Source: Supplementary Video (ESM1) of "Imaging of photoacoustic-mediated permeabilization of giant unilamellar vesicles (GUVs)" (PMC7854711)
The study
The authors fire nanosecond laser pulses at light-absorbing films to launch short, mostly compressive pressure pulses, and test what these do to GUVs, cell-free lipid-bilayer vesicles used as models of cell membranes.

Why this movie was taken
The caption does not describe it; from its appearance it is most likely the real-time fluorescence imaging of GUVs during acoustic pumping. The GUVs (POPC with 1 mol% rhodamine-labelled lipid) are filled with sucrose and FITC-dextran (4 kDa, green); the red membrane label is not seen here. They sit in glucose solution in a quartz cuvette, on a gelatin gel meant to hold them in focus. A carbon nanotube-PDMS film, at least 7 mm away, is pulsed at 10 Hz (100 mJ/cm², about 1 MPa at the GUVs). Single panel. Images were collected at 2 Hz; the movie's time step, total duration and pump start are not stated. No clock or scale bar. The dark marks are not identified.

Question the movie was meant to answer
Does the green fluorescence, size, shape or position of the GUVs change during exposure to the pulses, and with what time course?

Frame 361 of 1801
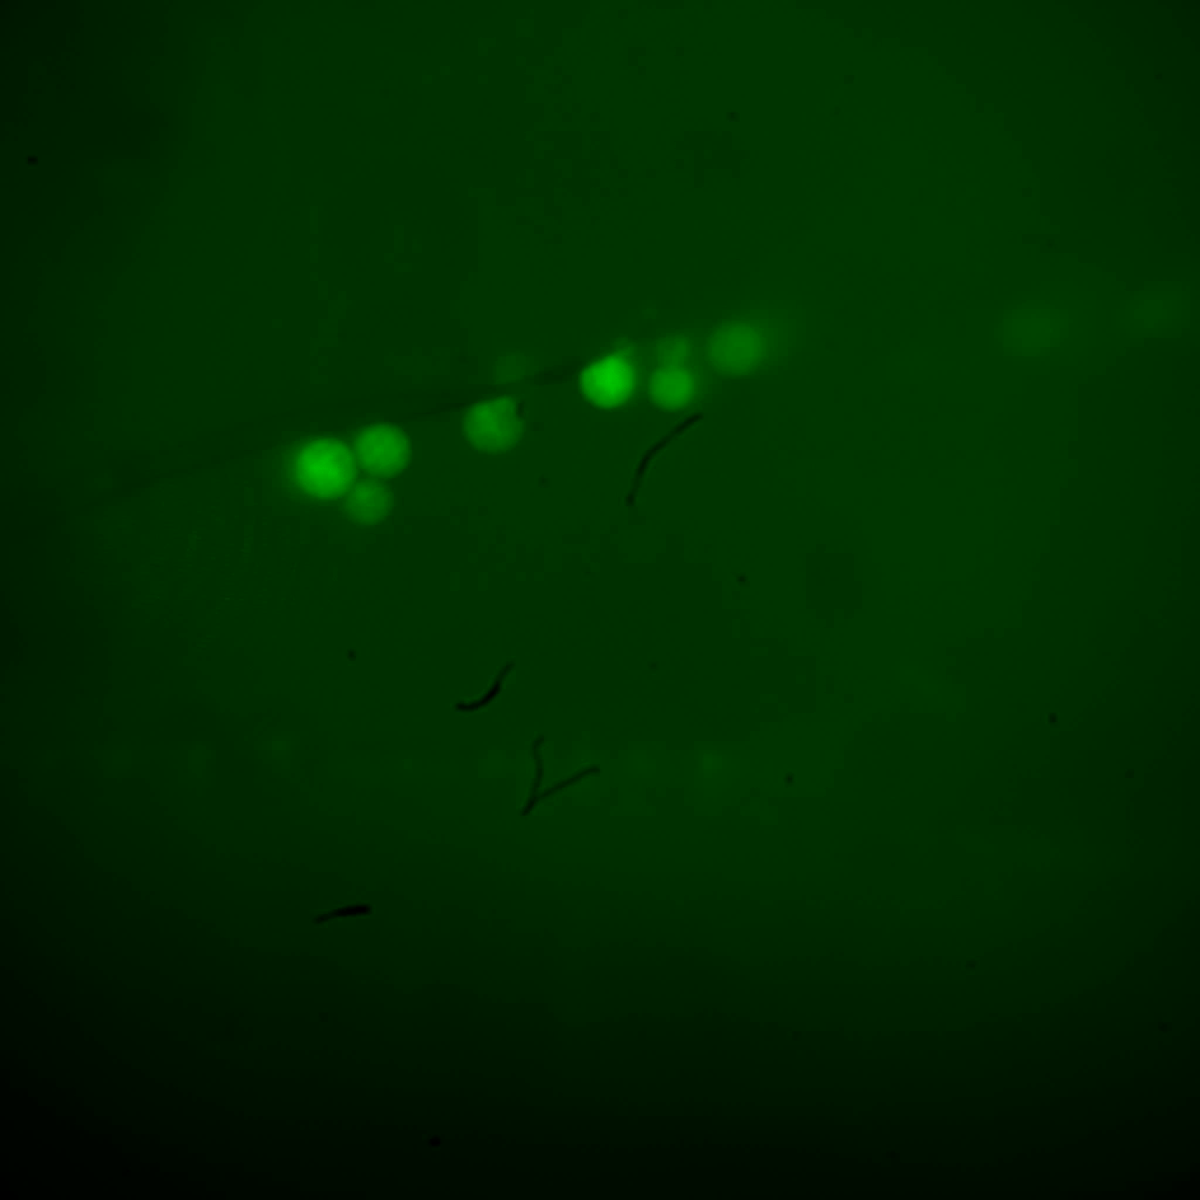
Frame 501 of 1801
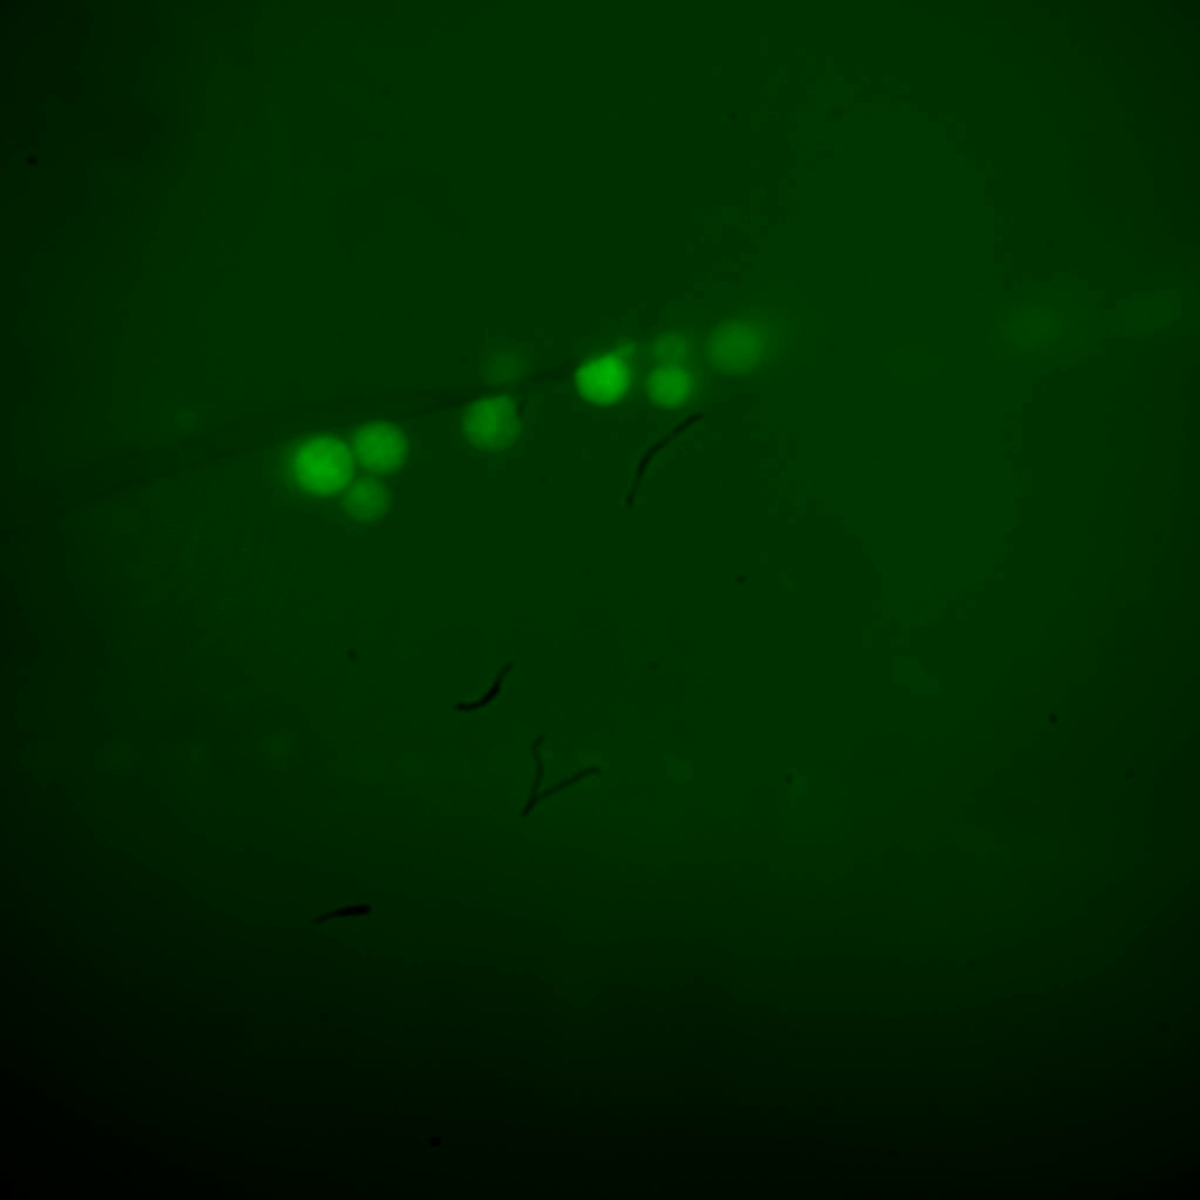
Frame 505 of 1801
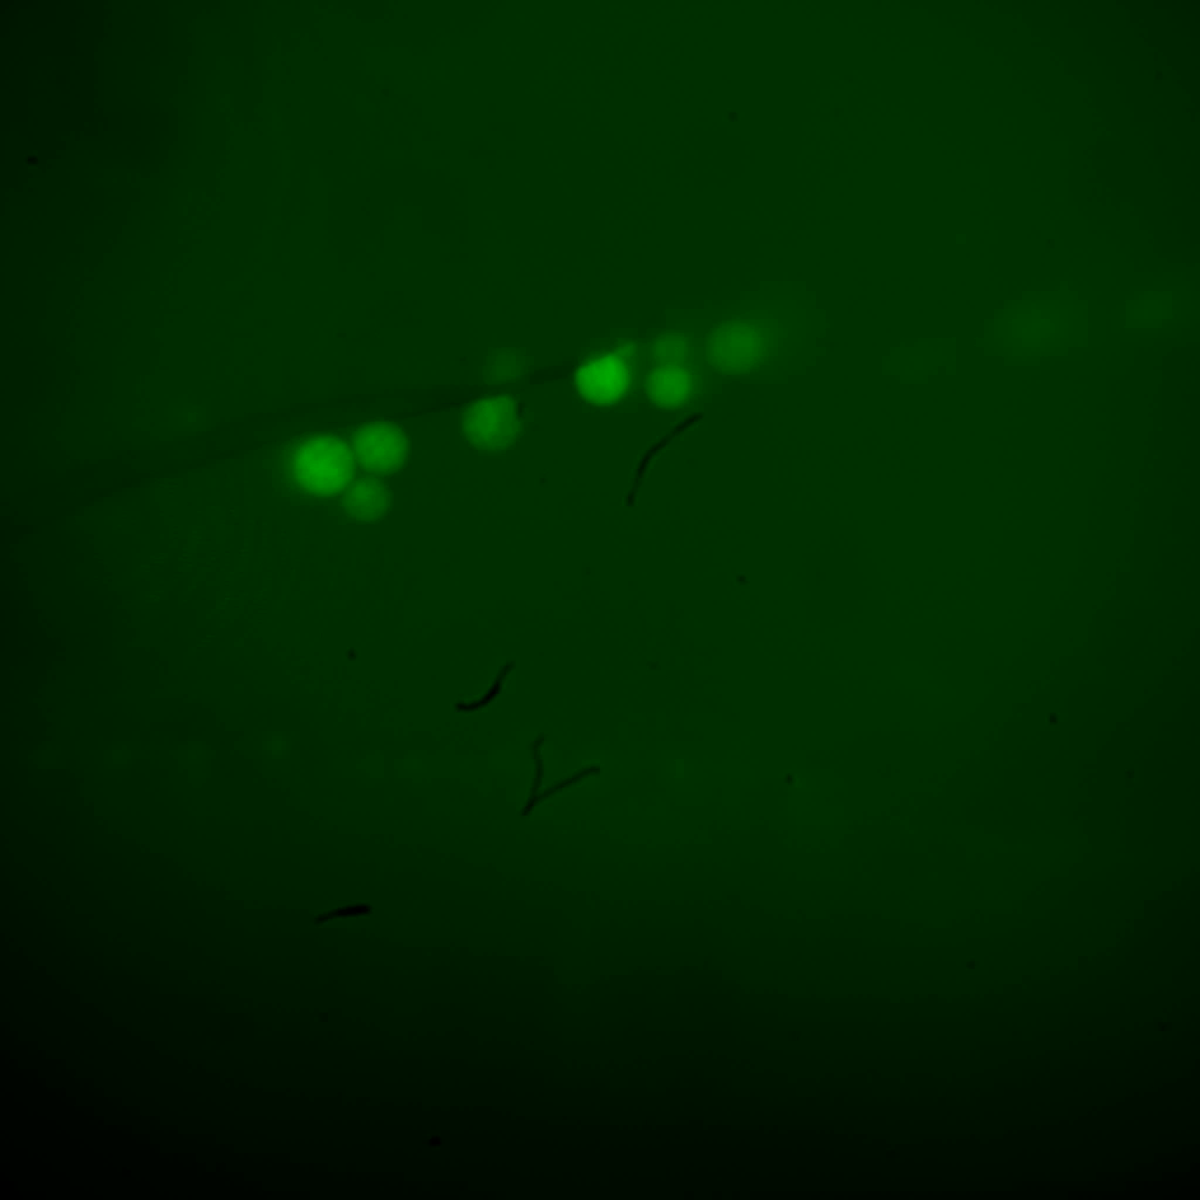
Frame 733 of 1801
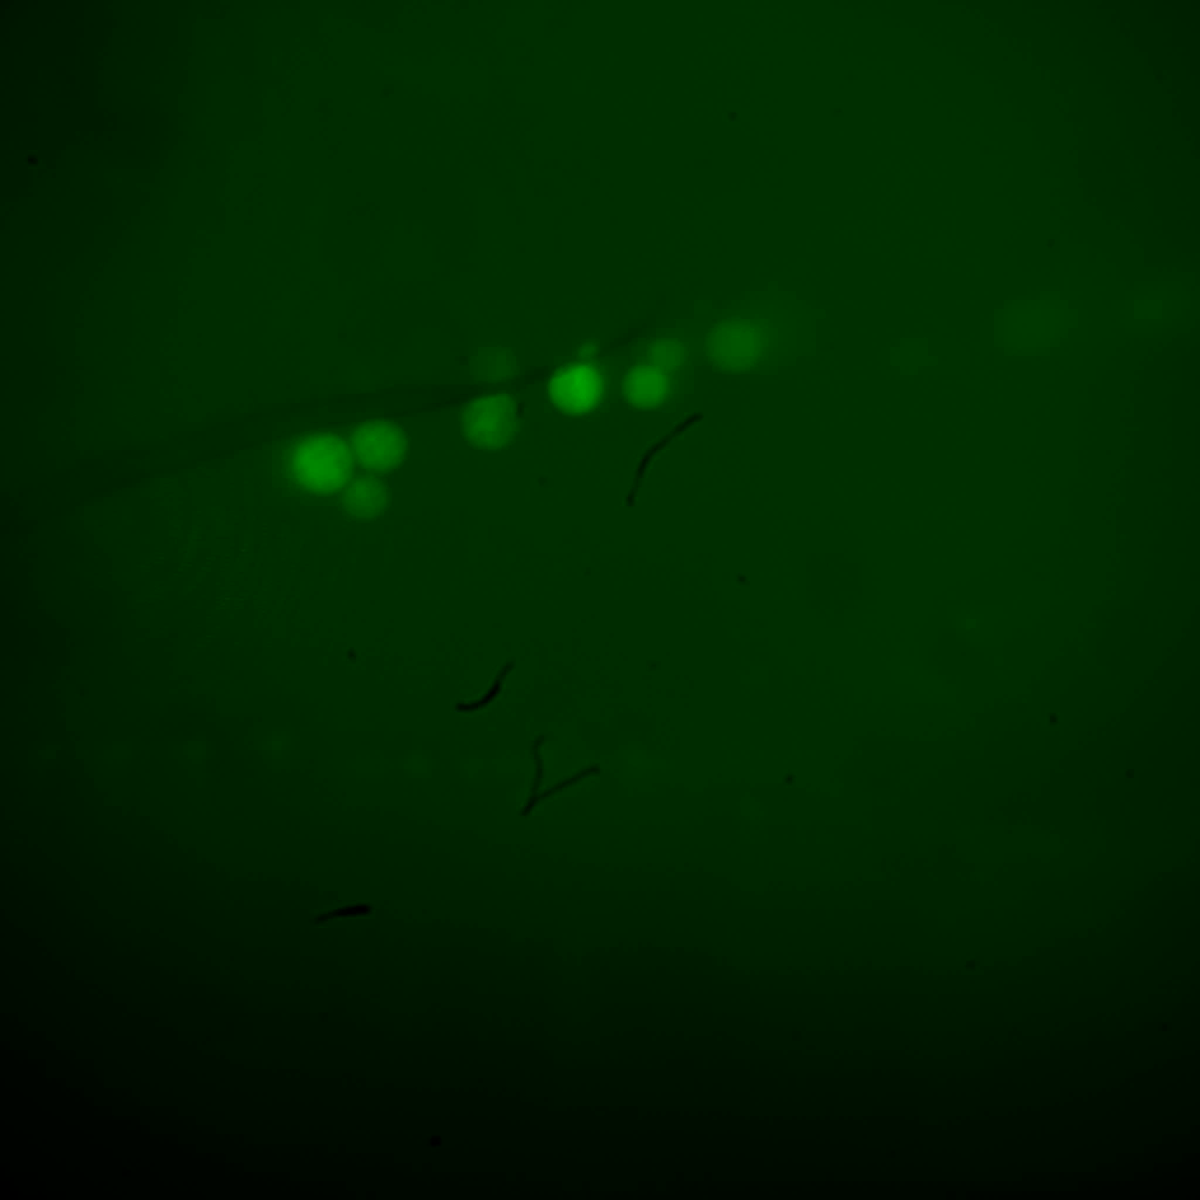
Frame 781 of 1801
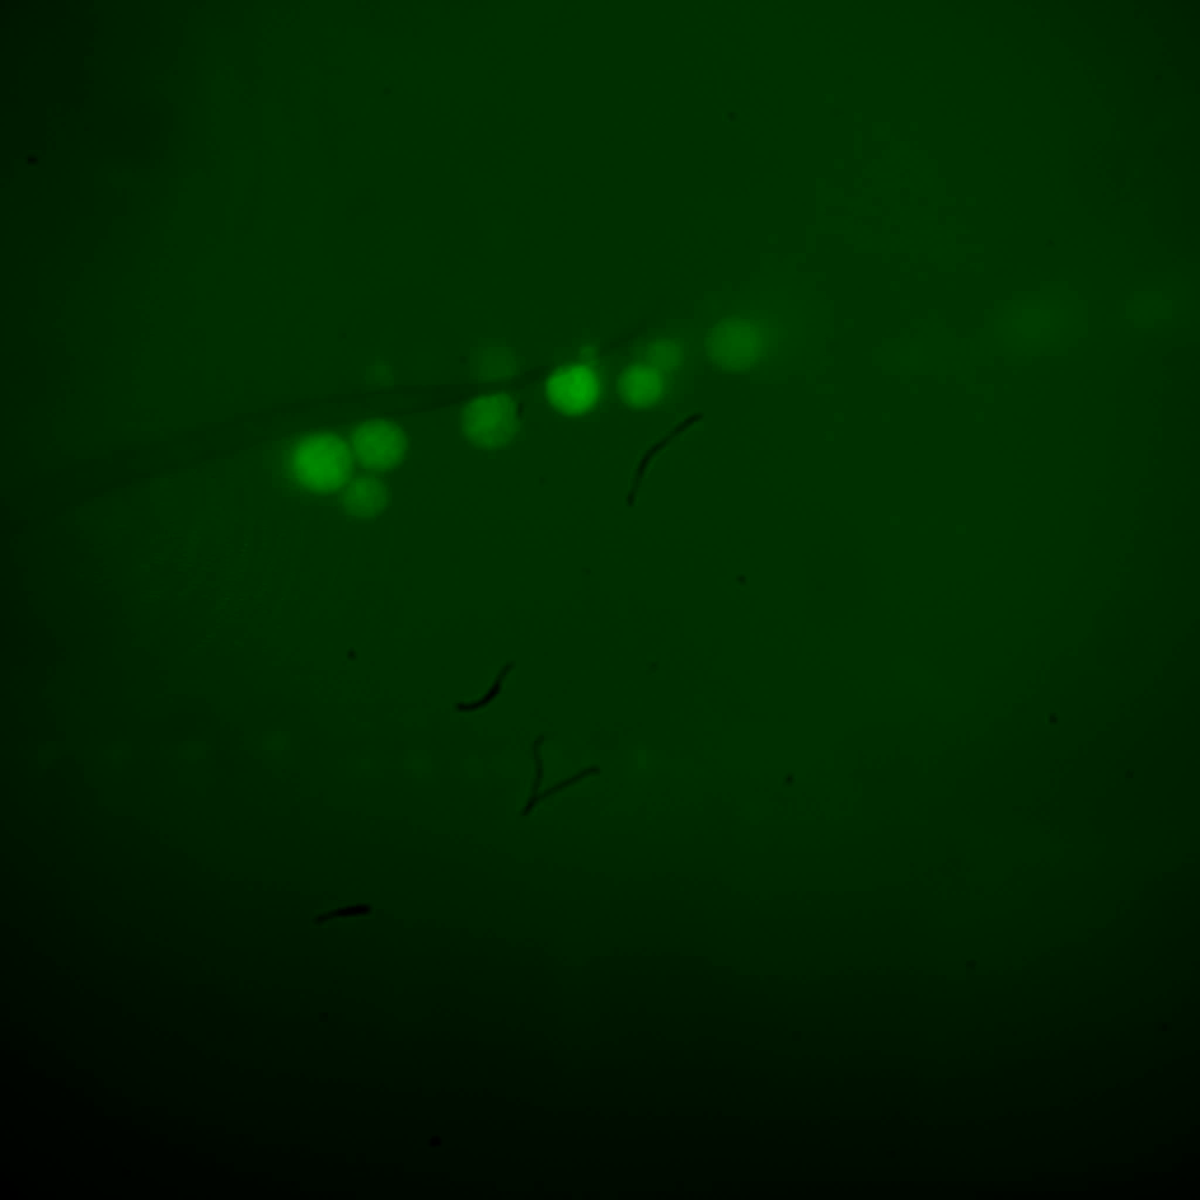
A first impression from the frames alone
Neighbouring vesicles start moving one after another, as a relay along the row. The frames show staggered starts in the same direction. The dim body behind the lone vesicle appears to shift by roughly half a bright-vesicle diameter between about frames 206 and 412. The bright vesicle leaves after about 515, the small neighbour clearly follows from about 566-618, and the dim body behind it only from about 780. The gap between bright and small vesicles first widens slightly, returns to its starting width by about 770, then closes to contact by about 1183, where relative motion stops. Uniform flow or stage drift should start all of them together. Inference: a release or strain front creeping through the gel along the crease, lipid tethers that tighten in turn, or sequential detachment of weakly adhering vesicles. The first step is the least certain, because that body is dim and partly hidden by the crease.

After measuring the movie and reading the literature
Stuck vesicles shift one after another
In one movie, a vesicle, and later a joined pair beside it that swings round and then slides, shift by 28-46 micrometres on a gel whose edge had moved beforehand; this looks more like staggered unsticking than a signal passed along the row, although the cause could not be tested.

What could not be tested comes first. There is one movie, no pulse-free control and no membrane image, so neither a role for the sound nor any link between vesicles can be shown. Only two independent units are well timed, with a third loosely timed: too few to establish a sequence.

The vesicles were meant to sit still on gelatin while pulses released their dye. Half of the ten fitted bodies do stay. The image itself is steady, and Fig 7a's timed panels fix the rate at 2 Hz and about 0.89 µm per pixel. The bright vesicle starts near frame 488 and its small neighbour near 576, about 44 seconds later, ending 34 and 46 µm from where they began. Their gap widens from 65 to 78 px, then closes to apparent contact by 1141. So far the first reader was right.

The last step is not a relay step. The dim body behind the neighbour moves from 604-645, not 780. Its projected distance from the neighbour stays at 37-40 px while the line joining them swings by nearly 50 degrees. A synthetic test, with the dim body held still, shows that the fit would have seen them part. They behave as one pair that pivots and is dragged. The first step is real but smaller than claimed: both edges of the dim body behind the lone vesicle move, 6-14 px by frame 401 after removing shared motion, and the crease covers it early.

The support also moves. The crease, which I take to be the gel edge, shifts by 18 px at left and 5.5 px near the bright vesicle, mostly in frames 257-400, and does so simultaneously at seven positions. That speaks against a front creeping along the visible edge. It precedes the bright vesicle's start by over a minute, so cause is not shown. A faint body meanwhile travels the opposite way, against a single uniform flow.

I infer staggered failure of weak adhesion on a deforming gel, with weight or weak flow as drive. An order running one way along three movers occurs by chance one time in three. Still open is a pull from the bright vesicle: the neighbour starts when the gap is near its widest. But it slows to 0.040 px per frame and then speeds up while the bright vesicle is still, which a simple link does not predict.

The paper calls these vesicles stationary, though Fig 7a shows the displacement and Methods mention movement toward the source. Adhered vesicles that start and stop as adhesion changes are known in shear flow. The use of this finding is mainly a caution about 'stationary'.

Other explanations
1. Strain front creeping along the crease (about 5%). For: the gel edge moves, with a gradient in size. Against: it moves at all 7 positions together (half-shift frames 305-321 over 405 px), whereas B and N, 68 px apart, start 88 frames apart; R does not follow. A slow relaxation away from the visible edge is not excluded.

2. Link from B to N, by tether or flow (about 15%). For: gap stretches from 65 to 78 px, then N moves towards B and stops beside it. Against: N slows from 0.148 to 0.040 px/frame (frames 900-940) and then speeds up to 0.086-0.088 while B is still (0.002), which a simple elastic link does not predict. N slows but does not stop, so this is weak evidence. Membrane dye not imaged.

3. Slow flow or drift towards the sound source as adhesions fail (about 17%; may combine with the best explanation). For: Methods say GUVs move towards the source under pulses; Fig 4 shows a wave travelling sideways in its own image, but that is a different camera, so the direction here is unknown. Against a single uniform flow: one faint body moves the opposite way.

4. Stage drift, focus or occlusion artefact (about 3%). Excluded for B, N and D2 by static marks and relative tracking; occlusion contributes to D0's apparent shift.

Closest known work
Nearest opened: PMC13597639 'Vesicle adhesion in flow' (passages). Same: adhered GUVs stay put, translate slowly when adhesion falls, and stop when it returns. Differs: imposed shear flow and a chemically switched brush; no sound, no row. Left as new: only a description of two or three staggered starts on gelatin and one pivoting pair, in one movie.
PMC7854711 (source, opened): displacement visible in Fig 7a, general movement to source stated; timing not described.
PMC12931262 (opened by keyword, no passage matched; abstract opening only): stick-slip of vesicles driven by an internal magnetic particle; different drive.
PMC10883059 and PMC7074662 (not opened; search openings only): vesicle adhesion with buoyancy; secondary acoustic forces between cells in a standing wave.

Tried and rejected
Camera drift: rejected by static marks. Repeated frames: none identical. Four-step relay with D2 near 780: rejected. Constant N-D2 distance as a fitting artefact: rejected by synthetic frames. Strain front at relay speed along the visible crease: rejected, shift is simultaneous. My first wording that N 'nearly halts' and that trio and lone vesicle 'keep their spacing' throughout: withdrawn (N slows to 0.040 px/frame; references shift unequally during the gel movement). D0 as pure occlusion: rejected since both edges move, but size and onset are loose; the global fit of D0 is unreliable. Satellite-to-B distance: unstable fit, 18-35 px, not used. Traveller after x about 460: automatic tracking fails, read by eye. Lower faint row: mostly compression edges.

